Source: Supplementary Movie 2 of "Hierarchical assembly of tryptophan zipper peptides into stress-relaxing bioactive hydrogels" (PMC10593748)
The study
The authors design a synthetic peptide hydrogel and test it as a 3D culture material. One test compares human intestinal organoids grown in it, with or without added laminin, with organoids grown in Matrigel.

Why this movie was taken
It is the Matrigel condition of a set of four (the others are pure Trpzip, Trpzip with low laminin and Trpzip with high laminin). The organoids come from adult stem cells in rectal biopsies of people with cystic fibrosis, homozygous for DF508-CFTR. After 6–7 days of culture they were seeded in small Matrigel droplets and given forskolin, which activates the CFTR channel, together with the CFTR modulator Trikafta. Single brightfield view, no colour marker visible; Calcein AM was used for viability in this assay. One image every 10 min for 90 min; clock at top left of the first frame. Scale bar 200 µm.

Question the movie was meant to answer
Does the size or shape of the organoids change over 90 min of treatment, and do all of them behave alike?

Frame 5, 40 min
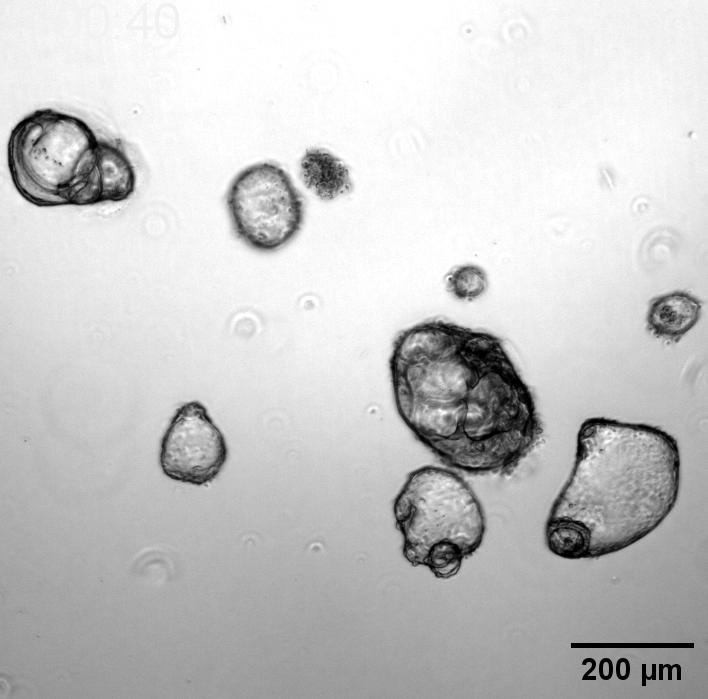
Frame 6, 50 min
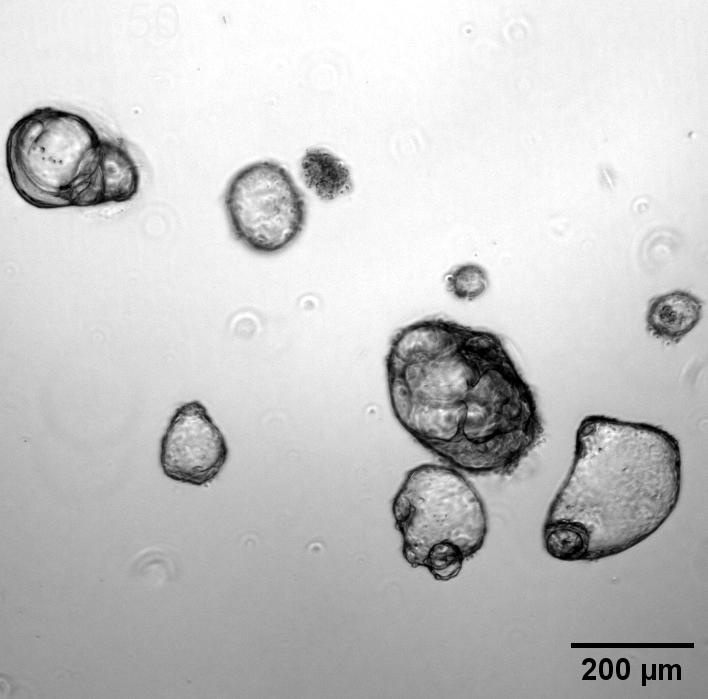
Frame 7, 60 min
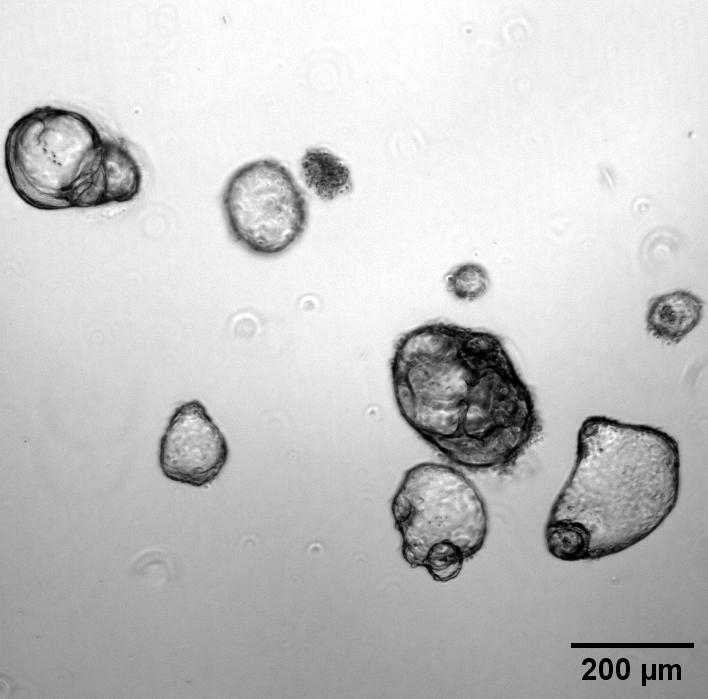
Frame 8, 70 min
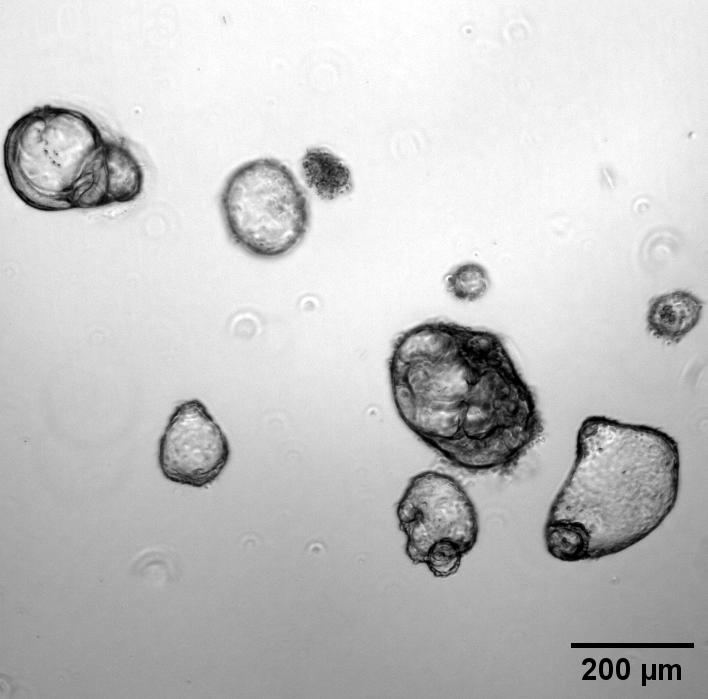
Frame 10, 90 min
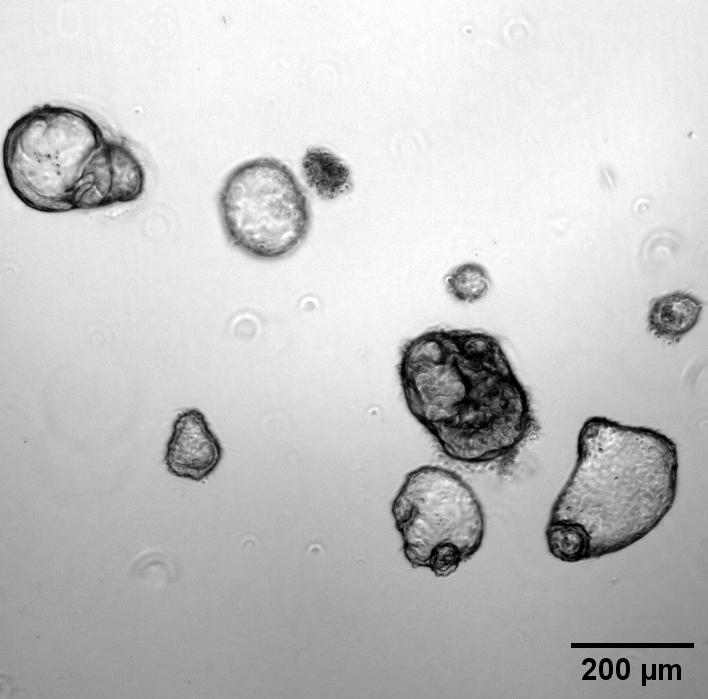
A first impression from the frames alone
Abrupt, mostly asynchronous volume losses after about an hour of swelling. Seen: the largest and bent organoids shrink at 60 min, the lobed one collapses at 70, the pear-shaped one at 80 (80 min from my notes), and the largest shrinks again by 90, while other organoids keep growing. Established: pressurised epithelial cysts in other systems can inflate and then collapse when the epithelium leaks. Inference: strained junctions or small tears open and sometimes reseal; active contraction is the main rival. No breach is visible and 10 min sampling hides the event.

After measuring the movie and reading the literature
Swelling organoids suddenly deflate, and one refills
In one movie, three of eight drug-swollen human gut organoids in Matrigel each lost 14–25% of their outline area within a single 10-minute interval, and one of the three clearly refilled; a brief leak in the wall is the likeliest cause but was not tested.

What cannot be tested comes first. Nothing in these data marks the lumen fluid or the cell junctions, and images come every 10 min. The volume losses can be measured; their cause can only be inferred.

Human rectal organoids with DF508-CFTR swell when forskolin and Trikafta open the rescued channel, because chloride and water enter a closed lumen. In this Matrigel movie eight organoids swell. Three of the eight then lose a large share of their outline in one interval. The lobed one doubles by 60 min, loses 22.6% by 70 min, then regains 10.6% and 6.1%. The pear-shaped one doubles by 70 min, loses 24.6% and then another 9.7%. The largest loses 8.2% at 60 min, regains 4.6%, and loses 13.8% by 90 min. The bent organoid and one at the edge only dip by 4–5%; three never drop. Debris varies by at most 2.4% per step, and the large losses are confined to single organoids, so focus, drift or splicing do not explain them.

The best explanation for those three is a leak in a pressurised wall (about 70%). The pear ends with a smaller lumen and a thicker, crumpled wall. The lobed refills at a rate within its earlier range, from which I infer that its cells still secreted and its wall held pressure again. That argument covers one of three: the pear never refills, and the largest fails a second time. No breach or expelled fluid is visible. Size does not set failure: two organoids pass 2.1–2.4 times their start without a drop, the largest fails at 1.44 times. Contraction that forces a junction open remains the main rival.

The only other swelling movie, high-laminin Trpzip, has two swelling organoids that grow without a drop to 1.94 and 1.80 times, too few to show an effect of the matrix. In the two non-swelling movies four organoids shrink, but gradually, by at most 5.4% per step. Abrupt loss is therefore seen in one movie only.

The paper shows 0 and 90 min images and one summed value, also in its rebuttal figure, and speaks of shrinkage only in non-swelling gels. The losses could lower its score: total area peaks at 178% at 50 min and ends at 168%.

The kind of event is known: over-inflated MDCK cysts appear to burst and repair, and intestinal organoids are described as showing CFTR-mediated inflation and collapse. Only the setting, a CFTR drug assay, may be new. The decisive test is dextran trapped in the lumen with a junction marker, imaged every few seconds, with and without myosin inhibition.

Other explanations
1. Active actomyosin contraction driving fluid out (20%). For: thick wall and crumpled base in pear. Against: passive recoil looks the same, and fluid must still leave by some route, so contraction may be what opens the leak. Not separable here. 
2. Refolding, rotation or fluid moving between chambers (5–8%). For: the largest has several chambers. Against: the whole outline of pear, with one visible main lumen, shrinks. 
3. Loss of secretion, reabsorption or death (3%). For: pear never refills; bent plateaus. Against: abruptness and the lobed refill; gradual shrinkage elsewhere looks different. 
4. Imaging or segmentation artefact (under 2% for the large drops). Against: stable debris, growing neighbours, three thresholds. 
5. Disturbance of the dish: unlikely for lobed and pear, which drop alone; open for the shared dips of largest and bent at 60 and 90 min.

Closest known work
PMC10997591 (opened, passages; Nat Commun 2024) is nearest: electrically over-inflated MDCK cysts appear to burst, can repair themselves, and mostly stop inflating afterwards, with no cell death seen; relaxing actomyosin increases inflation. It also says intestinal organoids are known for spontaneous CFTR-mediated inflation and collapse, and lists Tallapragada 2021, 'Inflation-collapse dynamics drive patterning and morphogenesis in intestinal organoids' (not opened). Same: a filling epithelial cyst drops abruptly and may recover. What is left as new: the setting only, human DF508 rectal organoids with drug-rescued CFTR in a 90 min swelling assay, 3 of 8 in one movie. 
PMC12807866 (abstract only): higher permeability lowers lumen pressure in pancreatic organoids. 
PMC10937908, PMC12777511, PMC10931982, PMC13763470 (opened, word searches): no report of burst or collapse found. PMC7580092 and PMC5408767, tried from memory as assay protocols, were unavailable, so absence from the assay literature is not established.

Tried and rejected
A single threshold without splitting merged lobed with largest and oval with debris; replaced by marker watershed. Fixed failure size: rejected. Fastest early swellers fail: not claimed; the largest first steps (lobed, bent, pear) use frame 1, which has another exposure, and the order is lost in later steps. Visible breach or plume: not seen. A matrix effect from the high-laminin movie: not claimed with 2 organoids. Sudden drops in the other two movies: none. The 'dark' object of the high-laminin movie segmented badly at the lower thresholds and was not used.

